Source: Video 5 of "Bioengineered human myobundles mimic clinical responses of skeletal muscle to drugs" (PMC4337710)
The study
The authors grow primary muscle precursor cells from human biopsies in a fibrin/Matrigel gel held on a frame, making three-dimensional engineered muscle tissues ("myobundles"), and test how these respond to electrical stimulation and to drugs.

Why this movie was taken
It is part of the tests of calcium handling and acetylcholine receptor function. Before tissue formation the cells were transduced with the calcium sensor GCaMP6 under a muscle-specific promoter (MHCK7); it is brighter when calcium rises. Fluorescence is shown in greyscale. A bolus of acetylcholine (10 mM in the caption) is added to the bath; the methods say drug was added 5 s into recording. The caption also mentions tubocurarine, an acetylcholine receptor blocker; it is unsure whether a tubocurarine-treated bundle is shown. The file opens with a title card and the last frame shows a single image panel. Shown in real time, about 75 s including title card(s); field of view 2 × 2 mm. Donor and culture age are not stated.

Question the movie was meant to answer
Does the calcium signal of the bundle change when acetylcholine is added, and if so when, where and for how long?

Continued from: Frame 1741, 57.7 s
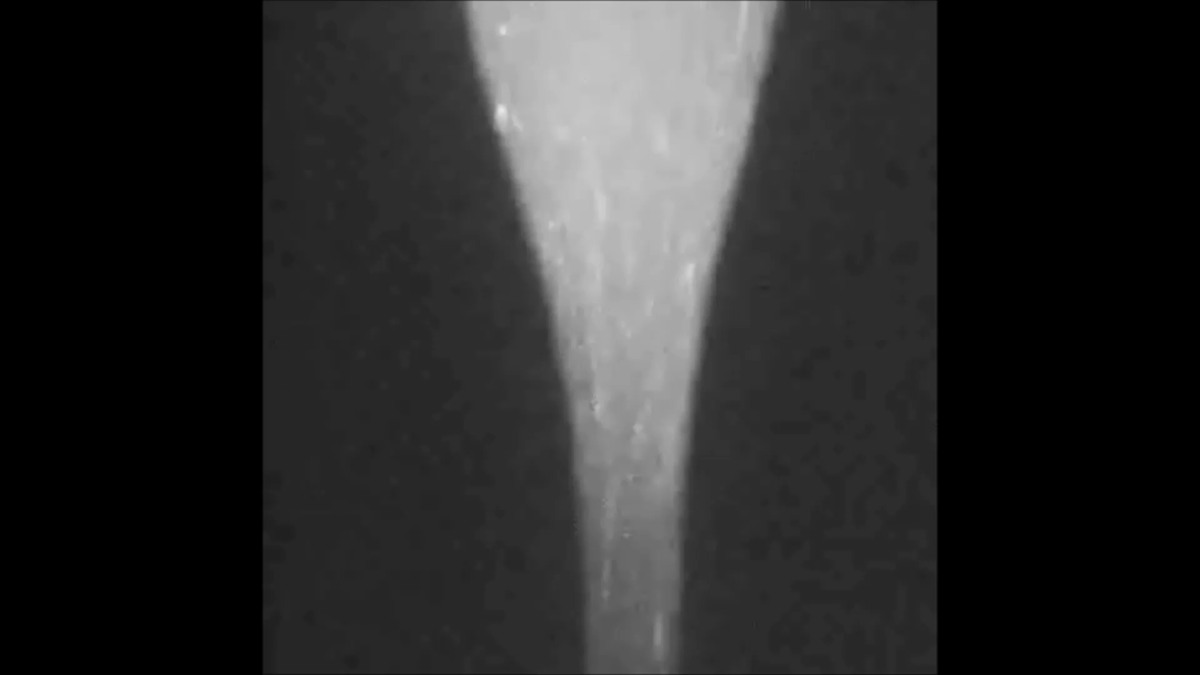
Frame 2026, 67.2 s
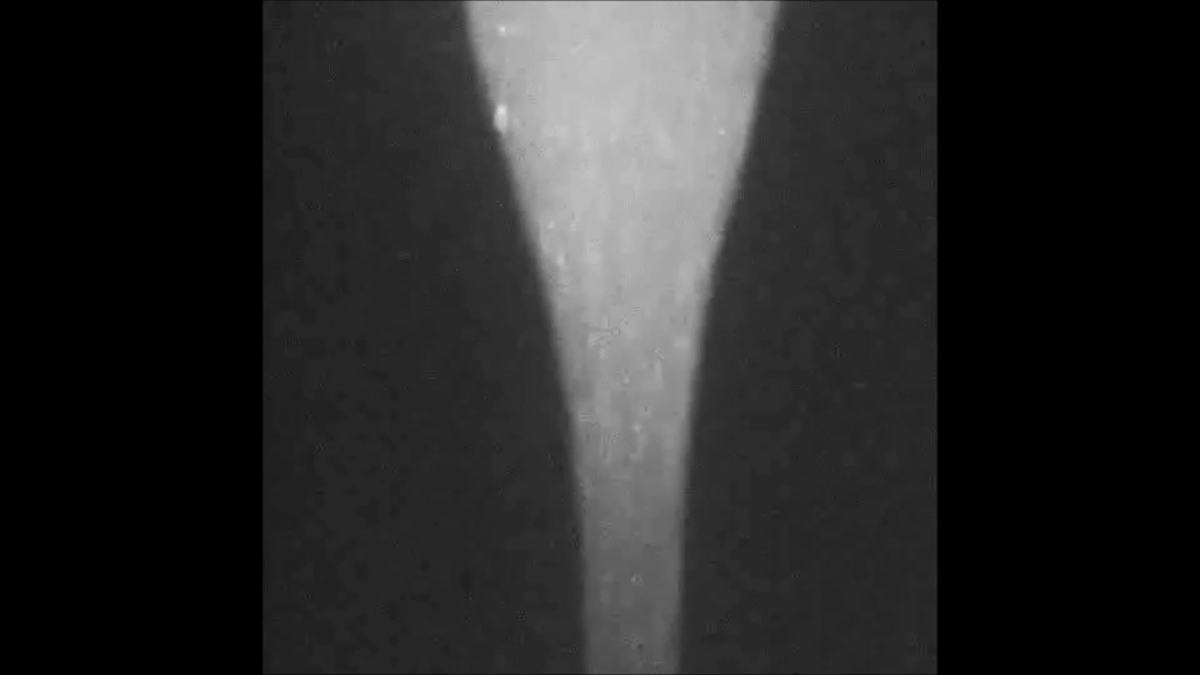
Tubocurarine's block holds, and the small rise that escaped it dies away: about 16 to 18 s after acetylcholine was added, this muscle shows no delayed bundle-wide calcium rise. At a similar delay the untreated bundle still clipped through its core. GCaMP6 in the narrow part, still 15 to 20% above rest at the start of this interval, slides to within a few per cent of its pre-drug level by 65 to 67 s, and the broad tissue settles likewise. The individual responders fade with it: the remnants of the long line in the narrow part and the short streak beside it weaken from about 60 s and are nearly gone by 65 s, and a streak on the tapering flank dims over the same period.

A competitive blocker could have been displaced progressively as agonist penetrated, recruiting more cells, but none visibly join. A fade over seconds is slower than the clearance seen after electrical stimulation of this study's bundles, so it suggests a waning drive, probably from receptors desensitising as they escape the blocker. The flank spot stays bright, as expected of a sensor-rich or damaged cell. Whether this bundle could respond fully without the blocker remains untested here.

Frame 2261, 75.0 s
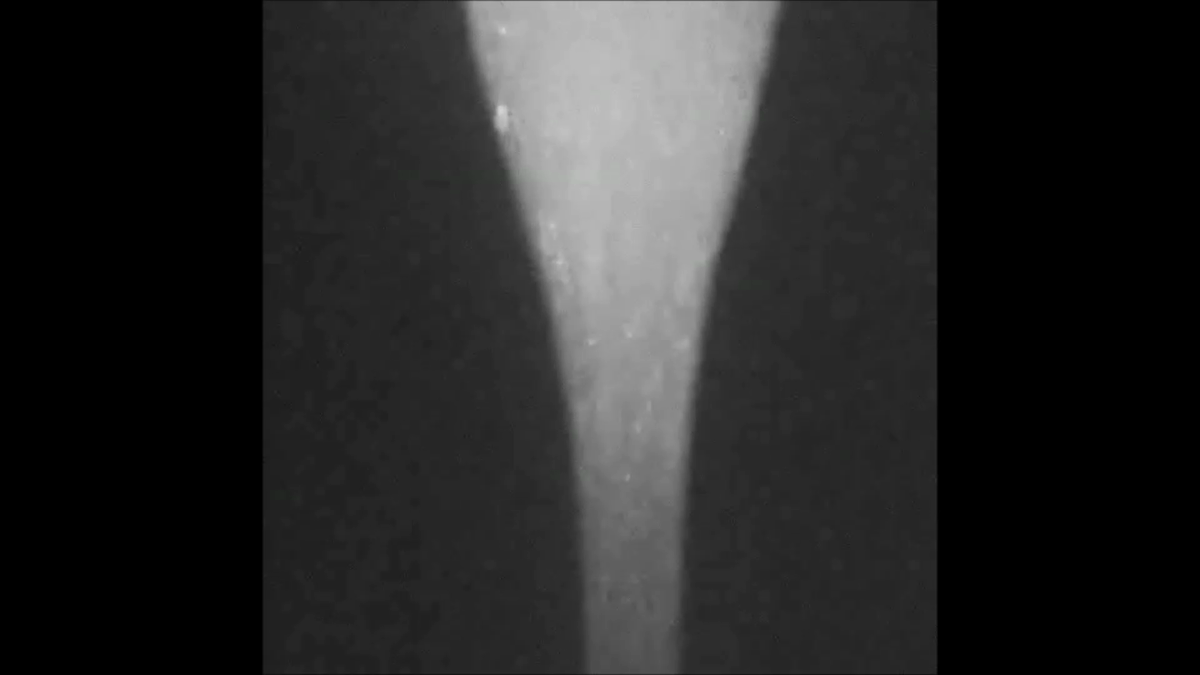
The tubocurarine-treated muscle stays quiet to the end, about 24 to 25 s after acetylcholine was added, with neither a late bundle-wide calcium rise nor new responding myotubes. GCaMP6 holds its level along the tissue and the outline stays in place. Small specks in the tapering region and neck sharpen and blur without lasting change, more like compression than firing. The flank spot remains bright, still fitting a sensor-rich or damaged cell.

At this delay the untreated bundle was still well above rest, so the blocker probably prevented the response rather than postponing it. Receptors that acetylcholine did reach may since have desensitised, making late escape less likely even if the agonist slowly displaced tubocurarine.

Together, the two bundles suggest that acetylcholine raises calcium for tens of seconds, mainly through nicotinic receptors. They cannot separate store release from entry, and with one bundle per condition and no positive control after the block, differing tissue responsiveness remains possible.

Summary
Engineered human myotubes lack a nerve, so bath acetylcholine acts directly on their receptors. Opened nicotinic channels depolarise the membrane, which should release stored calcium and may also let calcium in; GCaMP6 reports only the resulting rise.

After the title card, the first muscle rests with steady calcium from 4.8 to 7.6 s. Acetylcholine is marked as added at about 7.6 s, and the first myotube-like line and the narrow end light up about half a second later. The rise passes toward the wide end and fills the visible bundle by about 12 to 13 s. It stays high, then falls from the margins at about 17 s and clearly from 23 s, but remains above rest at the cut near 47.8 s. While calcium is high the bundle bows sideways by about 25 to 40 µm, then largely returns, which suggests tension rising and relaxing.

The second muscle, treated with tubocurarine, receives acetylcholine at about 49.7 s. It shows only a small rise, about 30 to 35% in its narrow part and 5 to 10% in its broad part, with a few brighter myotubes. This peaks near 53.5 s and is almost gone by 65 to 67 s. Its outline stays in place. Force is not measured in either.

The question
Yes: acetylcholine raises calcium. The movie answers onset and location clearly for this bundle, but duration only partly. Compared with the steady baseline (4.8 to 7.6 s), the first myotubes rise by 8.2 to 8.3 s, long stripes by 9.0 s and nearly the whole visible muscle by 13.1 s. At 47.7 s the signal is still about 1.4 to 1.8 times rest, so the response lasts at least 39 s; its end is not shown, and clipping hides the peak and early decline. The tubocurarine bundle (49.7 to 75.0 s) shows a weak rise that lasts roughly 15 s, supporting a need for nicotinic receptors. With one bundle per condition and no vehicle or post-block control, that remains suggestive, and store release is not separated from entry.

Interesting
1. The rise starts at the narrow end and reaches the wide end half a second or so later, at very roughly 3 mm/s. This is too slow for action potentials, so drug delivery or excitability probably varies along the tissue. The middle saturates first and unclips last largely because it was brightest at rest. The order is clear, the cause uncertain. Unclipped imaging with a dye in the bolus, or electrical stimulation, could test it.

2. Calcium falls over tens of seconds, although bundles in the study's electrical stimulation movie lose most of their signal within about a second once stimulation stops. Poor clearance is therefore unlikely. Desensitisation alone also looks too fast, since millimolar acetylcholine desensitised about 93% of receptor current within 3 s in a human muscle cell line (PMC6767687). A residual receptor current, maintained depolarisation or repeated firing could sustain it. Voltage imaging with tetrodotoxin, early agonist washout and force recording would distinguish these.

3. Some response survives tubocurarine: a faint rise strongest where the tissue is narrow, and a line more than half a millimetre long. Many receptors, incomplete block, easier drug access or mechanical disturbance could explain it; I am confident of the events, not the cause. A tubocurarine dose series, vehicle-only additions and α-bungarotoxin receptor labelling could test this.

